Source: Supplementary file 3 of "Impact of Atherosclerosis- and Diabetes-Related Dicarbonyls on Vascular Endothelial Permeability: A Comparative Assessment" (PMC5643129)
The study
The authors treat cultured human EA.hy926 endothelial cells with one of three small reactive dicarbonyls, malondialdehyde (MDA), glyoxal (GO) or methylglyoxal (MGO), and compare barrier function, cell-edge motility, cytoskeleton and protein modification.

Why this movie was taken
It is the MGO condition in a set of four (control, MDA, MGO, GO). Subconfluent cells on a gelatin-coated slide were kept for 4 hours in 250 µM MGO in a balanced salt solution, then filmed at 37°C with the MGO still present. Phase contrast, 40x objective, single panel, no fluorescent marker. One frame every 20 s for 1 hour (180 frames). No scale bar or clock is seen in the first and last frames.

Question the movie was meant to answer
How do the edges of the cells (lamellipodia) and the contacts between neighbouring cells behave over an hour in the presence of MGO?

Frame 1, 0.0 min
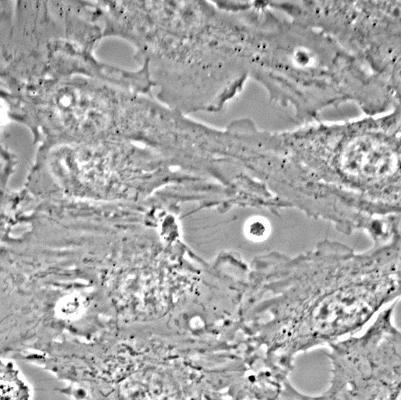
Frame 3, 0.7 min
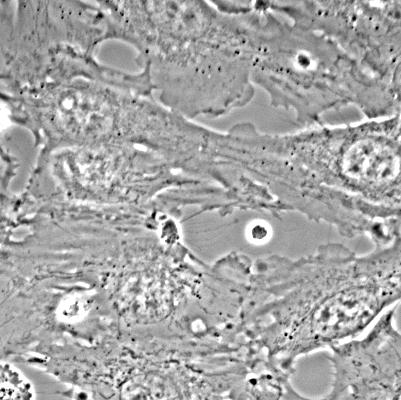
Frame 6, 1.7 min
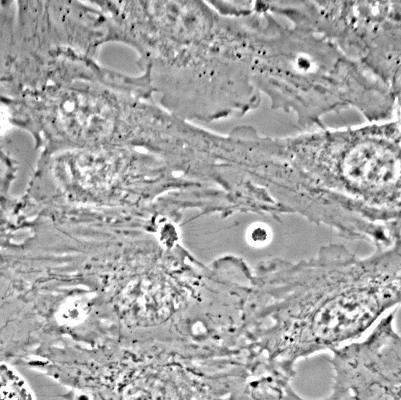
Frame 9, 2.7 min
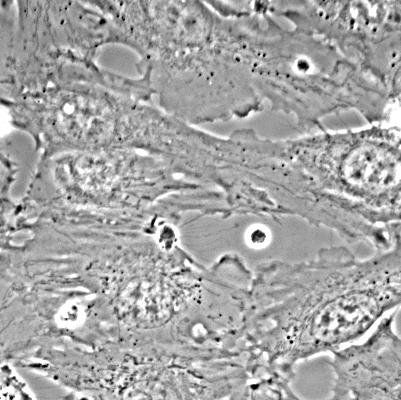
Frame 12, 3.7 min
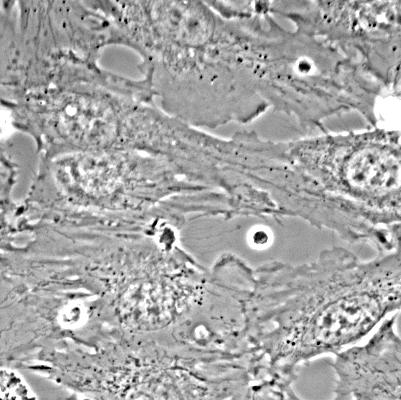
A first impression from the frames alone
The field switches from protrusion to opening at about 20-25 min, and two separate edges stop at similar times. Seen: the upper cell's front and the central gap's lower lobe belong to different cells. Both gain nearly all their ground in the first 15-25 min and then hold for the rest of the hour. The spaces behind the upper cell and at the bottom contact enlarge mainly after about 20 min. Inference: a shared time course in unconnected edges suggests a common input. It could be a transient burst of Rac-type activity after moving to the microscope or changing medium, or a gradual loss of protrusive drive with continuing MGO or salt-only medium. Coincidence between two edges is also possible. If the cause is a start-up transient, edge speeds averaged over the hour in any of the four conditions would partly measure handling.

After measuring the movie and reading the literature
Early edge stops look local, not field-wide
Two cell edges already advancing when filming began slowed at different moments within about 5 to 20 minutes, while a third edge advanced late and edges in two sister movies moved at scattered times, so separate local episodes are likelier than one shared switch, although a small start-up effect cannot be excluded.

The test that would settle this, resting slides on the stage and filming several fields, cannot be run here, and my own early-versus-late count did not exclude a start-up effect.

The first reader saw two edges stop advancing at about 20 to 25 minutes while spaces elsewhere opened, and suspected a shared cause. The early advance is real. After drift correction, 2 of 2 named fronts made 86% of their ground in the first 15 minutes. The space behind the upper cell opened mostly between 15 and 27 minutes, and the bottom contact widened mainly from about 20 minutes, with slits earlier.

The shared stop is not supported. The upper front's centre slows at about 5 minutes and the lobe at about 11. Both move sideways: the upper front reaches its right end about 9 minutes after its centre, and the lobe its left end about 10 minutes after its right part. The upper front ends beside the facing cell; the lobe ends with space ahead. One other edge, the rim of the lens-shaped gap, advances at 42 to 54 minutes.

In glyoxal a front travels along one cell, passing four levels at about 6, 18, 27 and 35 minutes; in control, fronts move both before 20 and at 30 to 40 minutes. In the MDA movie none of 8 sampled lines shows a large advance, so it cannot test timing of large fronts.

Against this reading, 65 of 90 crossed blocks in the MGO movie, 105 of 173 in control and 110 of 219 in the shorter glyoxal movie fall before 20 minutes. The outlines favour early times and the count has false positives, but an early excess remains possible. Whole-field change also falls in the MGO, control and MDA movies, partly from settling drift and focus.

Is the coincidence telling? With assumed durations of 5 to 25 minutes, two independent episodes running at time zero end within 6 minutes of each other in 51 to 76% of simulated cases. The paper's Figure 3 marks lamellipodia near these edges as active at time zero. Two similar stops are therefore weak evidence.

I conclude, at about 70%, that these are separate local episodes. Why each stopped is untested; neither Rac nor contact was measured. Transient, travelling lamellipodia with roughly ten-minute cycles are known, as is local gap closure by endothelial lamellipodia. The paper averages speeds and gives no time course; its fixed-cell Figure 5 does not address timing. Nothing general is left as new.

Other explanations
1. Start-up transient (handling, temperature, Rac burst): about 17%. For: 65 of 90 blocks in MGO, 105 of 173 in control and 110 of 219 in GO are crossed before 20 min; 11 of 16 tiles in main, 12 in control and 13 in MDA peak in the first 5 min, and the activity index falls in these three. Against: the block count is biased to early times because the outlines were drawn on ground free at the start and each block is timed once; the index includes early drift and focus settling; only 4 of 16 GO tiles peak first, and GO and control fronts start at scattered times. The slide was moved without washing out the dicarbonyl, so a medium change at that moment is not supported. Rac was not measured.
2. Loss of drive from continuing MGO or salt-only medium: about 10%. For: late protrusion in MGO is smaller than A and B, with 10 of 90 blocks crossed after 40 min against 24 of 173 in control, a small difference. Against: the lens rim advances at 42-54 min, after more than 4 h of exposure; salt-only medium is shared with control, which still protrudes.
3. Contact stops both edges: about 2%. It may fit A, but B has open space ahead.
4. Drift or focus artefact for A and B themselves: about 1%. Both cross ground in drift-corrected kymographs; the stable-gap comparison had median peak 4.0 against 15.8 and 22.5.

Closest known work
PMC3914813 (passages opened), the nearest: model and review of transient lamellipodia. Same: local episodes that start and end without upstream signal change, cycles of about 10 min, travel along the cell perimeter. Differs: a model, other cells, no MGO.
PMC4320108 (passages opened): HUVEC local lamellipodia by kymograph; they protrude, withdraw and close gaps. Differs: confluent cells, thrombin or S1P; S1P gives coordinated protrusion within about 5 min, an example of a true common input.
PMC7815704 (passages opened): endothelial junction lamellipodia, locally controlled, closing gaps. Differs: 1-5 um structures at VE-cadherin junctions.
PMC5643129 (source, opened): same movies, no time analysis.
PMC12454053 and PMC12154078: abstract openings seen only.
Left as new: nothing general, only the timing of these particular edges in one MGO field.

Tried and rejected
Whole-field activity index: contaminated by drift, focus and debris. First control registration failed around blank frame 17; redone. Texture segmentation leaked into the smooth lamella of the upper gap from about 18 min and tracked the bottom gap poorly; a looser version also failed for the top gap. Block-crossing count over all spaces: hand-drawn outlines, first-crossing bias, and false positives (73 blocks in MDA although 8 of 8 kymographs show no large front; 13 lens blocks coincide with debris), so it is reported but not decisive. My earlier statement that 121 of 197 late lens pixels prove the late front is replaced by direct viewing. My earlier claim that control and GO refute a start-up effect is withdrawn.

